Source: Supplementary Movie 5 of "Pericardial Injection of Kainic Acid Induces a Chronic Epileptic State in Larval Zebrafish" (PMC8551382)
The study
The authors inject kainic acid (KA), an agonist of kainate and AMPA glutamate receptors, at 5 mg/kg into the pericardium of 3-day-old zebrafish larvae (nacre background), and examine the brain and behaviour over the next 4 days. Controls receive vehicle.

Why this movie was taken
It is an example of the recordings used to quantify tail movement, which commercial tracking systems could not pick up. It shows a KA-injected larva; Supplementary Movie 6 is the vehicle control. Larvae were placed in 1% methylcellulose and imaged at 10x for 30 s; pixel changes in a part of the tail were then measured frame by frame. Single panel, transmitted light, no fluorescent marker. The day after injection (1 to 4), the playback speed and the scale are not given.

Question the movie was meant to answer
Does the tail of a KA-injected larva move during the recording, and if so how and how often?

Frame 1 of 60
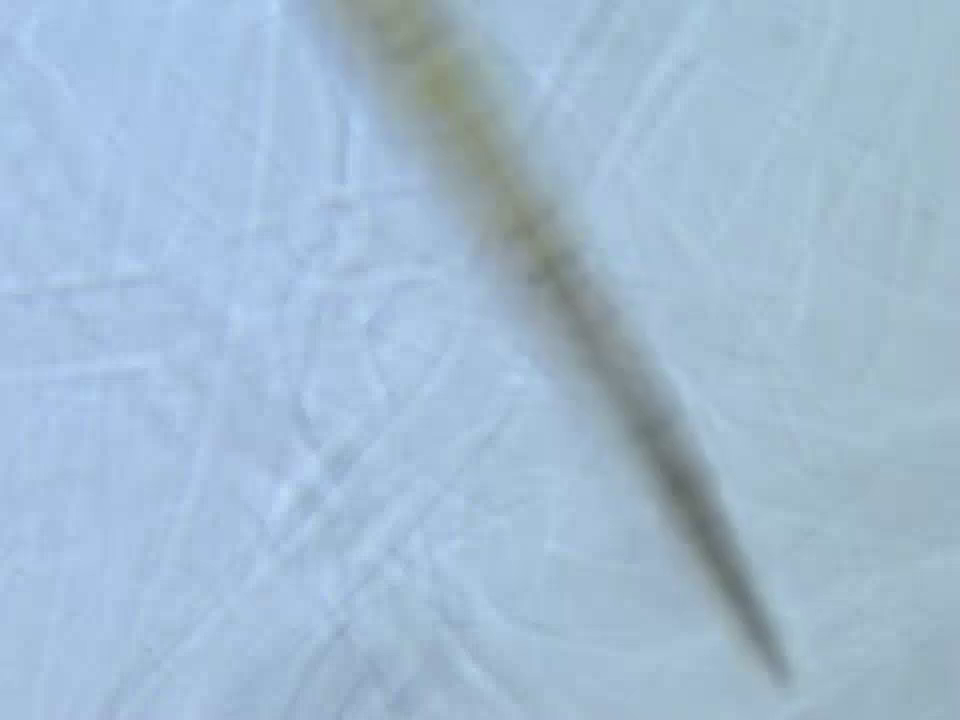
The tail of a zebrafish larva is a swimming motor: segmented muscle lies on either side of the flexible notochord, and the spinal cord above it drives the two sides. In healthy larvae, glutamatergic neurons in the hindbrain and spinal cord excite motor neurons, while glycinergic commissural neurons silence the opposite side, so contractions alternate and travel tailward in brief bouts separated by rest. The motor neurons release acetylcholine onto muscle, so kainic acid would act upstream, on kainate and AMPA receptors of central neurons. Acute overactivation can produce seizure-like discharge, and excitotoxic injury could later leave the circuit either hyperexcitable or weakened. The recording asks which kind of motor output, if any, reaches the tail one to four days after injection; viscous methylcellulose slows swimming but still lets the tail bend.

At this moment the tail has little overall bend, but its trunk end is smeared while the marks behind it are clear. The smear runs mainly across the tail, because faint transverse bands remain separate along its axis. That would fit a tail already moving from side to side within the exposure, although one frame cannot exclude a body lying partly out of focus. The tail narrows to a fine point, probably because we see it from above or below with the fin fold on edge. The yellow cast toward the trunk fits xanthophores, which nacre fish keep while lacking melanophores.

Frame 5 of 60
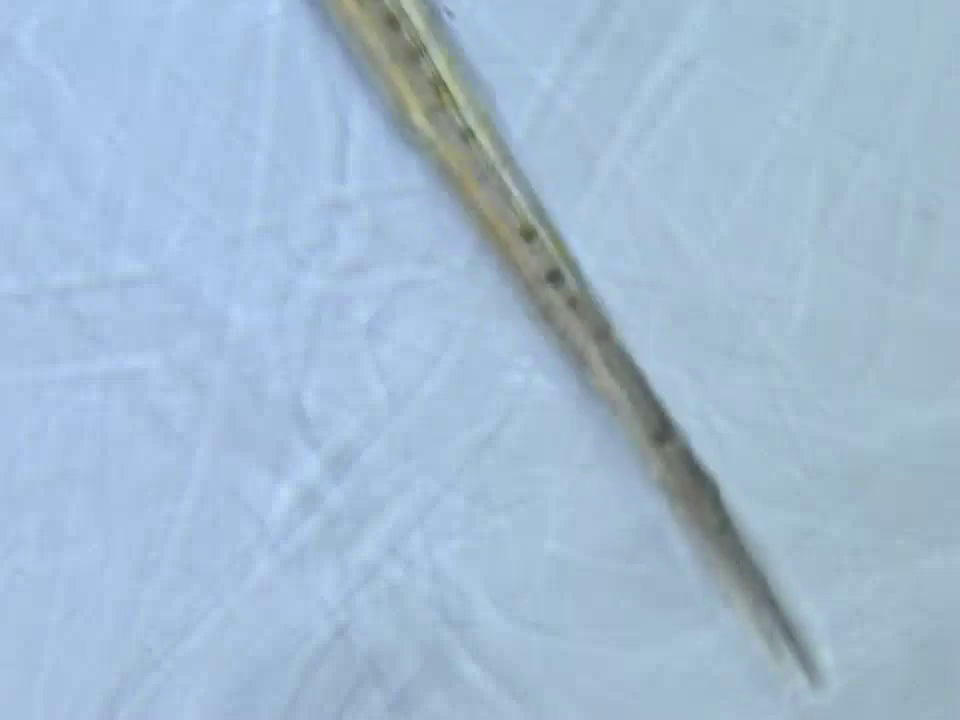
The larva has been shaking its trunk and tail from side to side and now pauses. Through frames 1–4 the trunk end is smeared across its width, yet the dark bands keep their spacing along it; the tip shifts slightly to and fro. By frame 5 the tail is straight and crisp, and the bands have resolved into round spots, while the marks behind it have not changed. A loss of focus would blur the spots equally in every direction, so movement faster than the exposure explains this better, although some heave in depth could accompany it. The smear persists over four frames around one mean position, so it is repeated oscillation rather than a single jerk.

The sweep is largest toward the trunk and smallest at the tip, unlike a normal tail beat, so the drive may lie farther forward. Rapid motor neuron firing after kainic acid could produce this, but so could vigorous swimming against the methylcellulose. As shaking stops, the tail also slides slightly tailward, as if the larva had been pushed forward and the medium now carries it back.

The dark spots along the midline are probably iridophores, whose reflecting platelets block transmitted light and which nacre fish retain.

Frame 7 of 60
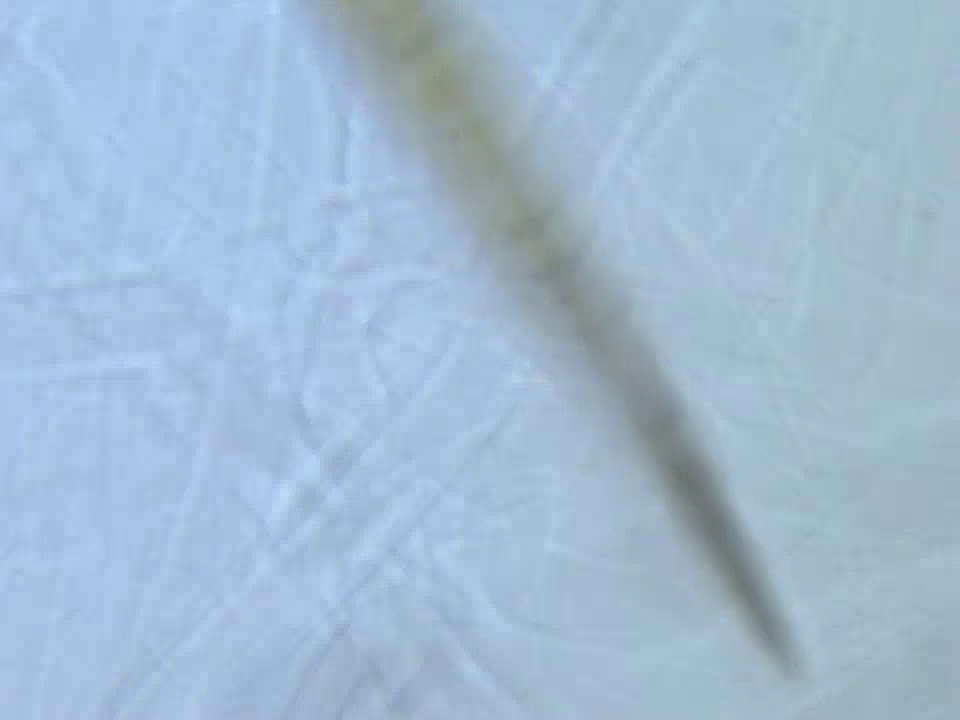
The trunk and tail are shaking from side to side again after about one quiet frame. The tail softens slightly in frame 6; by frame 7 the iridophores are drawn out into bars across the tail, but the bars keep the spacing the spots had along it, and the marks behind stay sharp. The movement is therefore mainly sideways and faster than the exposure. It is greatest toward the trunk and least at the tip, where a lateral swimming stroke would normally be largest, so the trunk probably leads and the tail is carried along. Rolling of the thin tail should broaden the fin-bearing tip, which it does not.

The iridophores and distal tail slide headward together by about a tenth of the trunk's width. That fits the larva being driven slightly forward as it shakes. The tail's average midline also bows faintly, a hint that one side shortens more.

Rapid left–right contraction could produce this, whether the circuit is hyperexcitable after kainic acid or is making an ordinary attempt to swim. Individual beats cannot be followed because they blur together.

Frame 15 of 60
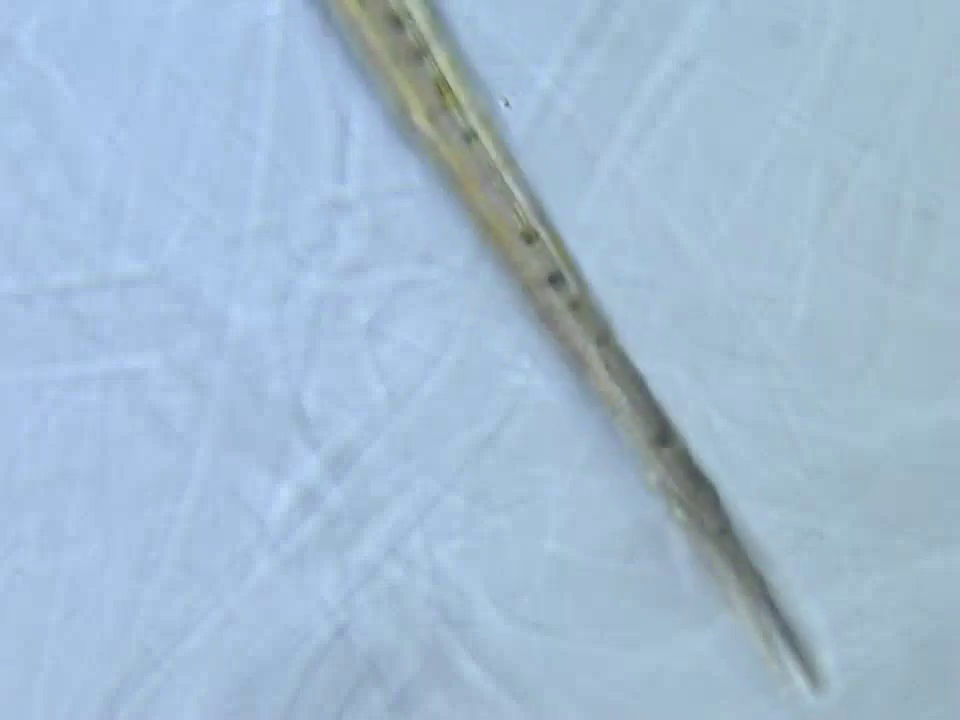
The larva now repeats the cycle: the trunk shakes, stops, and shakes again, returning each time to nearly the same posture. The transverse smear and bow are greatest around frame 8; frame 9 shows iridophores reappearing within a haze, as if the exposure caught both movement and rest. The tail is sharp by 10, smeared again by 12–13, and recovered at 14–15. In frame 11 the trunk end softens before the tip, so the movement again seems led from the trunk.

With each episode the iridophores and tip slide headward by up to about a quarter of the trunk's width, then tailward on recovery. This suggests forward thrust followed by recoil of the methylcellulose and body, rather than passive drift.

Repeated episodes suggest recurring bursts of motor drive. Kainate-induced hyperexcitability could generate them, but swimming or struggling against the medium could too. Crisp postures recur about every five frames, which gives a spacing between bursts and not a beat rate, since the beats are lost within each exposure. The heartbeat probably moves the body too little to explain this.

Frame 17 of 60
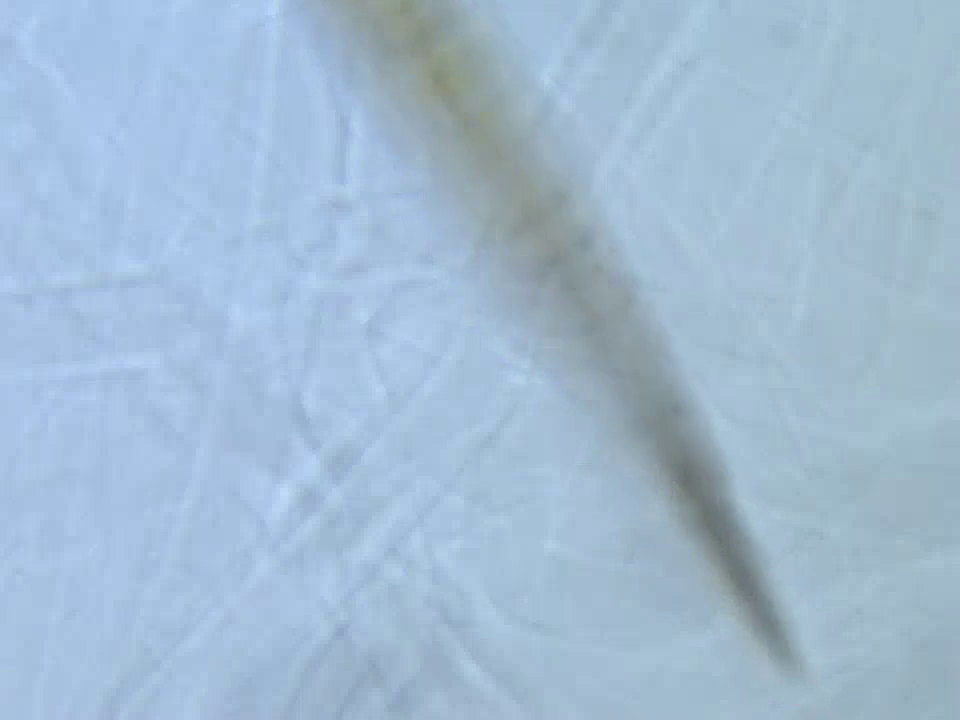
The trunk and tail have begun another burst, and a sideways bend again builds during it. Within one frame of the straight, sharp posture, the iridophores are drawn into transverse bars, most strongly toward the trunk, and slide headward along with the tip. One frame later the average midtail bows to one side while the tip shifts the other way, making a shallow C, much like the bow at frame 8. Muscle on the concave side is therefore probably shortening more than its partner, on top of the rapid side-to-side movement. A dorsal–ventral curve seen obliquely could look similar.

The abrupt departure from a recovered posture fits a fresh burst of motor drive better than slow drift. The sustained headward slide adds that this burst probably pushes the larva forward. No S-shaped wave can be made out, but the smear would hide one, so I cannot tell a swimming bout from a tremor. Seizure-like discharge and ordinary struggling both remain possible without comparing the vehicle control.

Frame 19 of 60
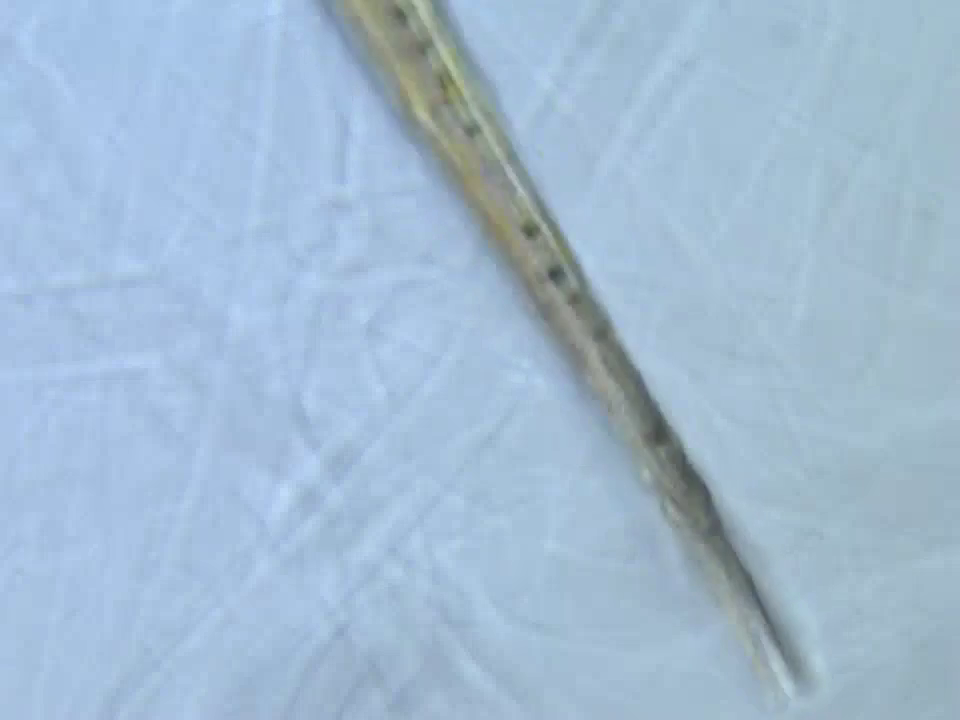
The trunk and tail have recovered from the burst within two frames, so the shaking was brief rather than a sustained tonic spasm. At frame 18 faint iridophores and straight edges already show through a haze, as if the exposure caught the end of the movement, and the shallow bow has largely straightened. By frame 19 the iridophores and muscle outline are sharp and have slid back tailward. The side-to-side imbalance therefore probably relaxed as the oscillation died away.

I see no mean bend to the opposite side, as expected if the notochord and body wall recoil passively against heavy damping by methylcellulose, although individual counterstrokes are hidden in the smear. At frame 19 the tip shows separate pale and dark margins that were not clear at 15, perhaps because the distal fin fold has twisted slightly.

Sharp postures near frames 5, 10, 14–15 and 19 now make recurrence more convincing. Repeated bursts from a hyperexcitable hindbrain or spinal circuit would fit, but so would intermittent swimming or struggling, and sparse sampling could create an apparent rhythm.

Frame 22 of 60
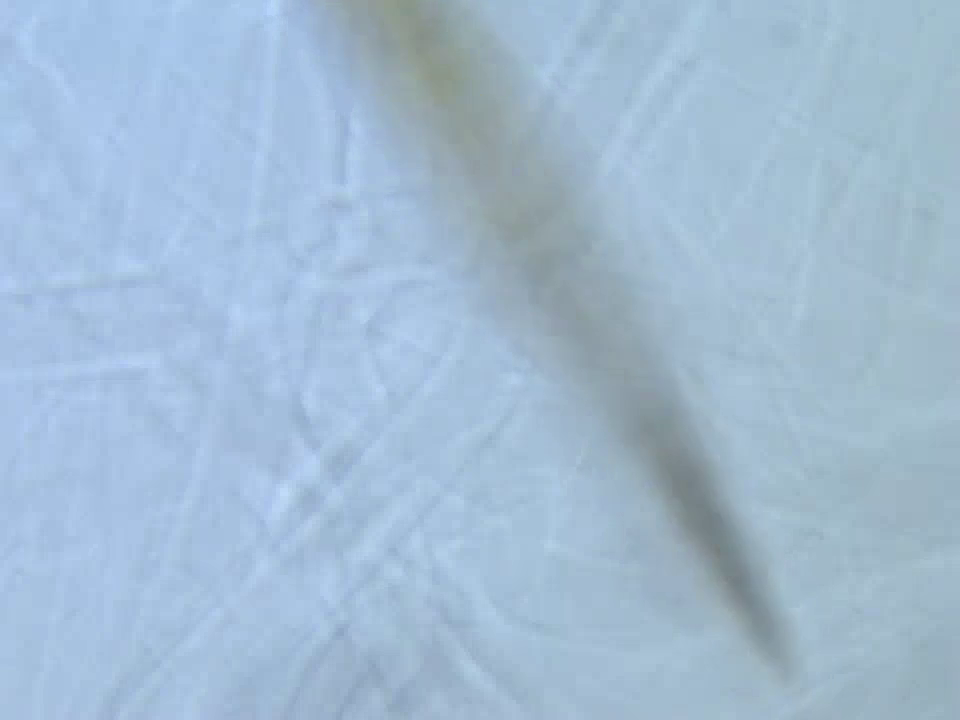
The larva has launched another shaking burst after a short quiet phase, so motor drive appears to come in discrete bursts. Through frame 20 the tail stays straight and the iridophores sharp, sliding only slightly tailward. By frame 21 the trunk is smeared across its width, and by frame 22 the smear is broader still. The tip stays better defined, so the sweep remains largest toward the trunk. The iridophores slide headward in both frames, as expected if the shaking pushes the larva forward through the medium. A faint bow in the midtail suggests a weak left–right imbalance on top of this.

The previous departure came around frame 16, so the five-frame spacing holds. If the 60 frames span the full 30 s, that is roughly one burst every 2.5 s. It says nothing about beats inside a burst: larval swimming beats at about 20–80 per second [PMC8492062], which these exposures would merge. Such spacing would fit recurrent bursting in a hyperexcitable circuit, but repeated swim attempts or struggling remain equally possible.

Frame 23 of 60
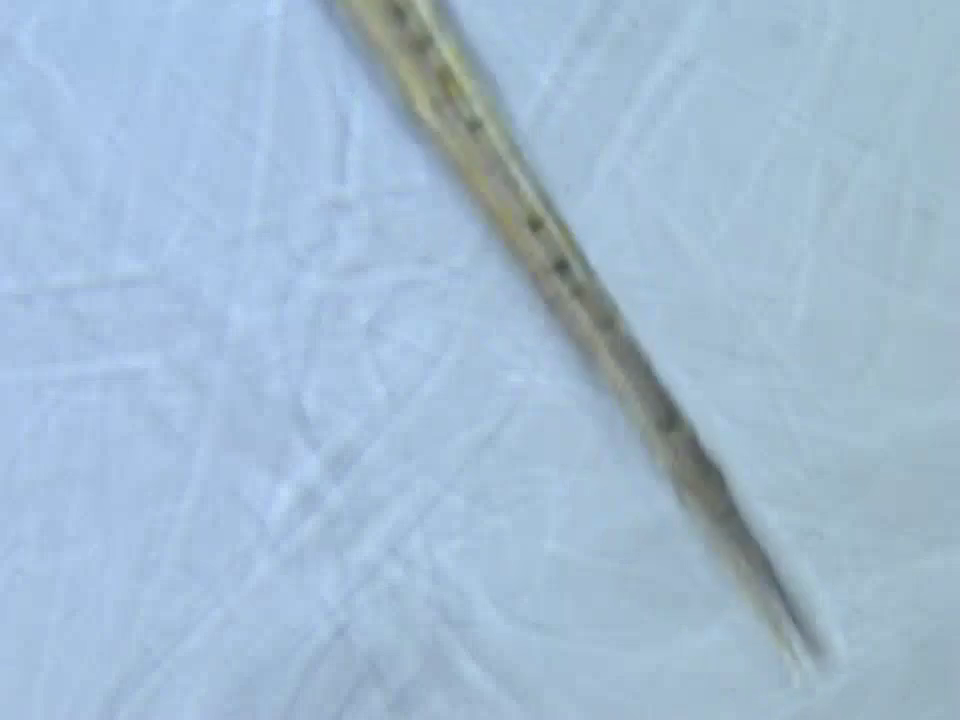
The trunk and tail have stopped shaking within one frame, so this burst of drive also ended quickly, with no sustained spasm. The faint bow has gone, and the iridophores and muscle outline are sharp again from the trunk end to near the tip. The trunk end, which swept farthest, shows the largest recovery.

The return is not a simple reversal. Compared with the quiet posture at frame 20, the whole tail now leans to one side, by about a fifth of the trunk's width at the iridophores and nearly half at the tip, while staying straight. The iridophore row keeps its place between the edges, so the tail has swung sideways rather than rolled. The pale and dark tip margins seen at 19–20 are still present. The tail also lies a little headward, as if the medium has not yet carried it back.

Elastic recoil of the notochord and body could stop the movement, but an active opposing contraction could too. This sharp posture comes only three or four frames after the last, so the five-frame spacing I described is looser than I implied. Irregular bursting, struggling or sparse sampling would all fit.

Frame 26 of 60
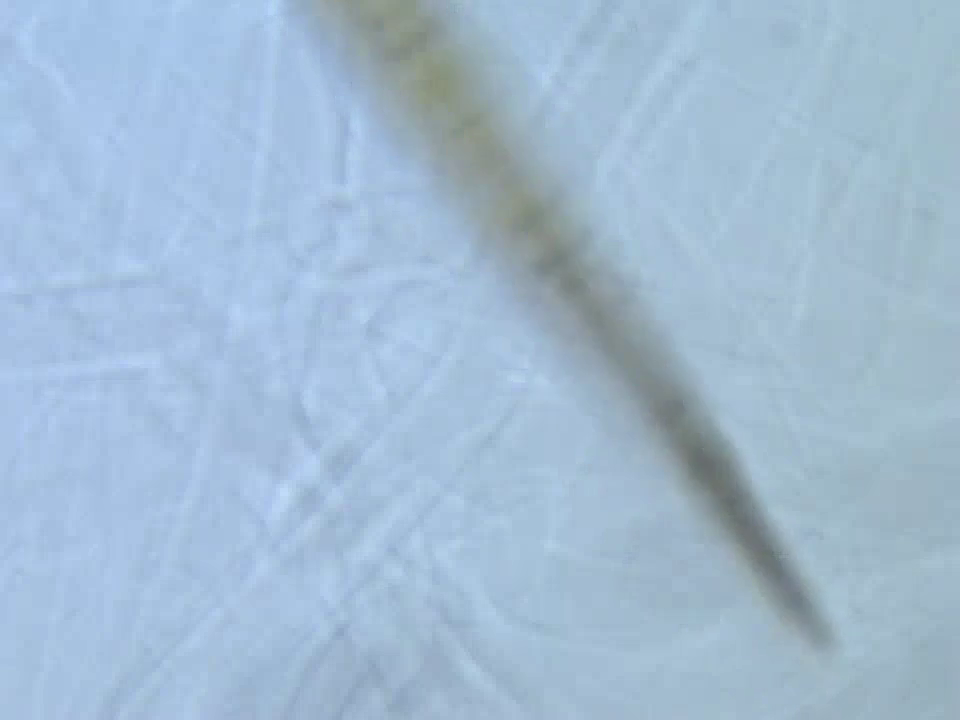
The larva has begun another shaking burst after holding still for only about two frames, so the motor drive keeps recurring with little rest. The tail stays sharp through frame 24, sliding slightly tailward. By frame 25 the trunk end is abruptly smeared from side to side, and by 26 the smear has spread further down the tail while the iridophores and tip slide headward.

The tail remains nearly straight but leans further to the same side as at frame 23, its distal part moving aside by roughly a third of a trunk width. This burst therefore swings the tail as a unit and adds little curvature, unlike the bowed one at frame 17. A turn of the body farther forward, outside the view, could produce that.

The two tip margins persist at frame 24 but merge by 25–26, as rapid movement would cause without any roll.

Departures near frames 16, 21 and 25 now follow a similar two-step course at four- to five-frame spacing. Such repetition would fit a bursting hindbrain or spinal circuit better than isolated postural adjustments, but intermittent swimming or struggling could produce it too, and aliasing remains possible.

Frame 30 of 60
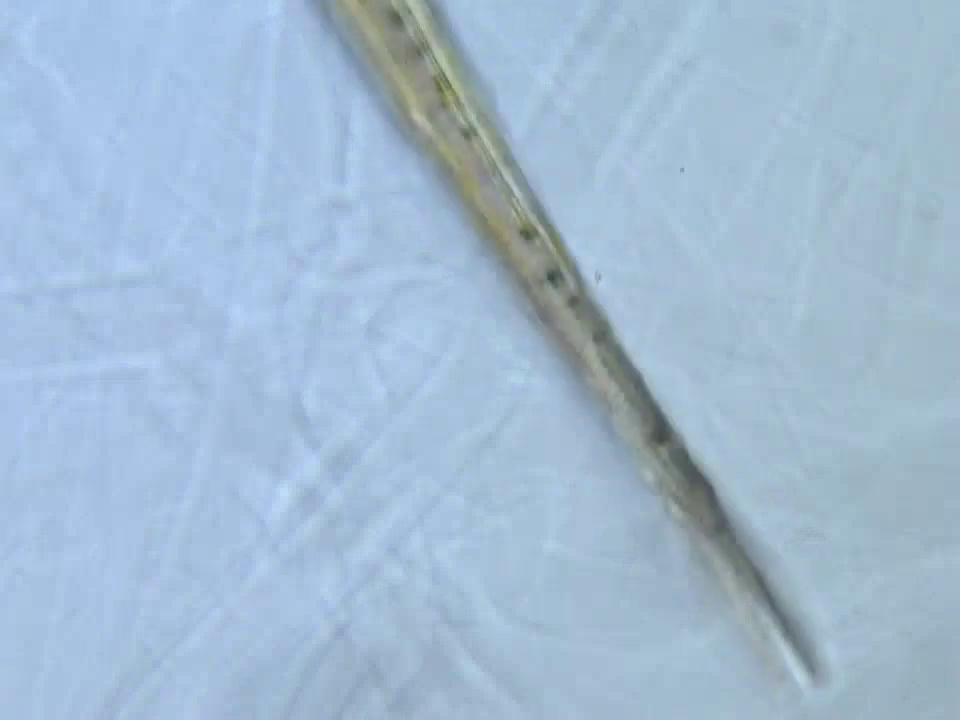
The larva has made a longer burst than the last one, so the motor drive varies in duration as well as timing. The transverse smear is broadest at frame 27, when the tail also lies farthest headward and farthest aside. At 28 the iridophores are distinct bars across the tail; at 29 they are crisp but pale within a haze, as if movement stopped partway through the exposure; by 30 they are sharp. Probably one burst kept the muscle active longer or two ran together; sparse sampling could also merge separate episodes.

The larva slides back tailward gradually over these three frames, and the distal tail returns from the side in the same steps. The sweep also shrinks rather than ending at once. That fits fading drive and a slow recoil of the stretched methylcellulose and body after a stronger forward push; an active counterforce is not required. The tail stays nearly straight, and any travelling wave would be hidden by the smear. The tip's pale and dark margins reappear as it stills. Irregular duration fits variable circuit bursting, swimming or struggling better than a steady rhythm.

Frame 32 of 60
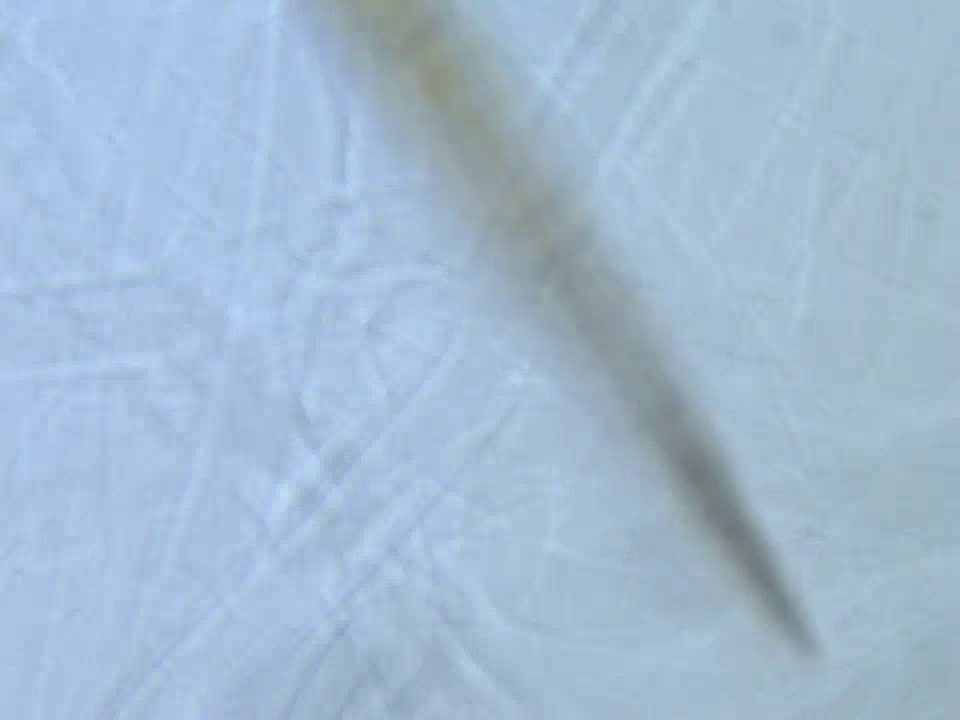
The trunk has left its sharp posture again after little or no rest, so another burst of drive probably follows directly on the long one. At frame 31 the trunk end softens while the iridophores and the tip's two margins can still be made out. By 32 the trunk is smeared across its width, the iridophores survive only as faint transverse bands, and they and the tip have slid headward. The average tail shape stays nearly straight, so neither side dominates, and any wave within the smear is not resolved.

Two specks in the medium beside the tail fade as it moves, whereas the marks behind it keep exactly their contrast. A change of focus would have altered those marks too, so the methylcellulose around the larva is probably being shaken and dragged along with it. The larva therefore works against a coupled, springy medium, which would help return it after each burst. That coupling still leaves kainate-driven discharge and ordinary struggling as equal possibilities.

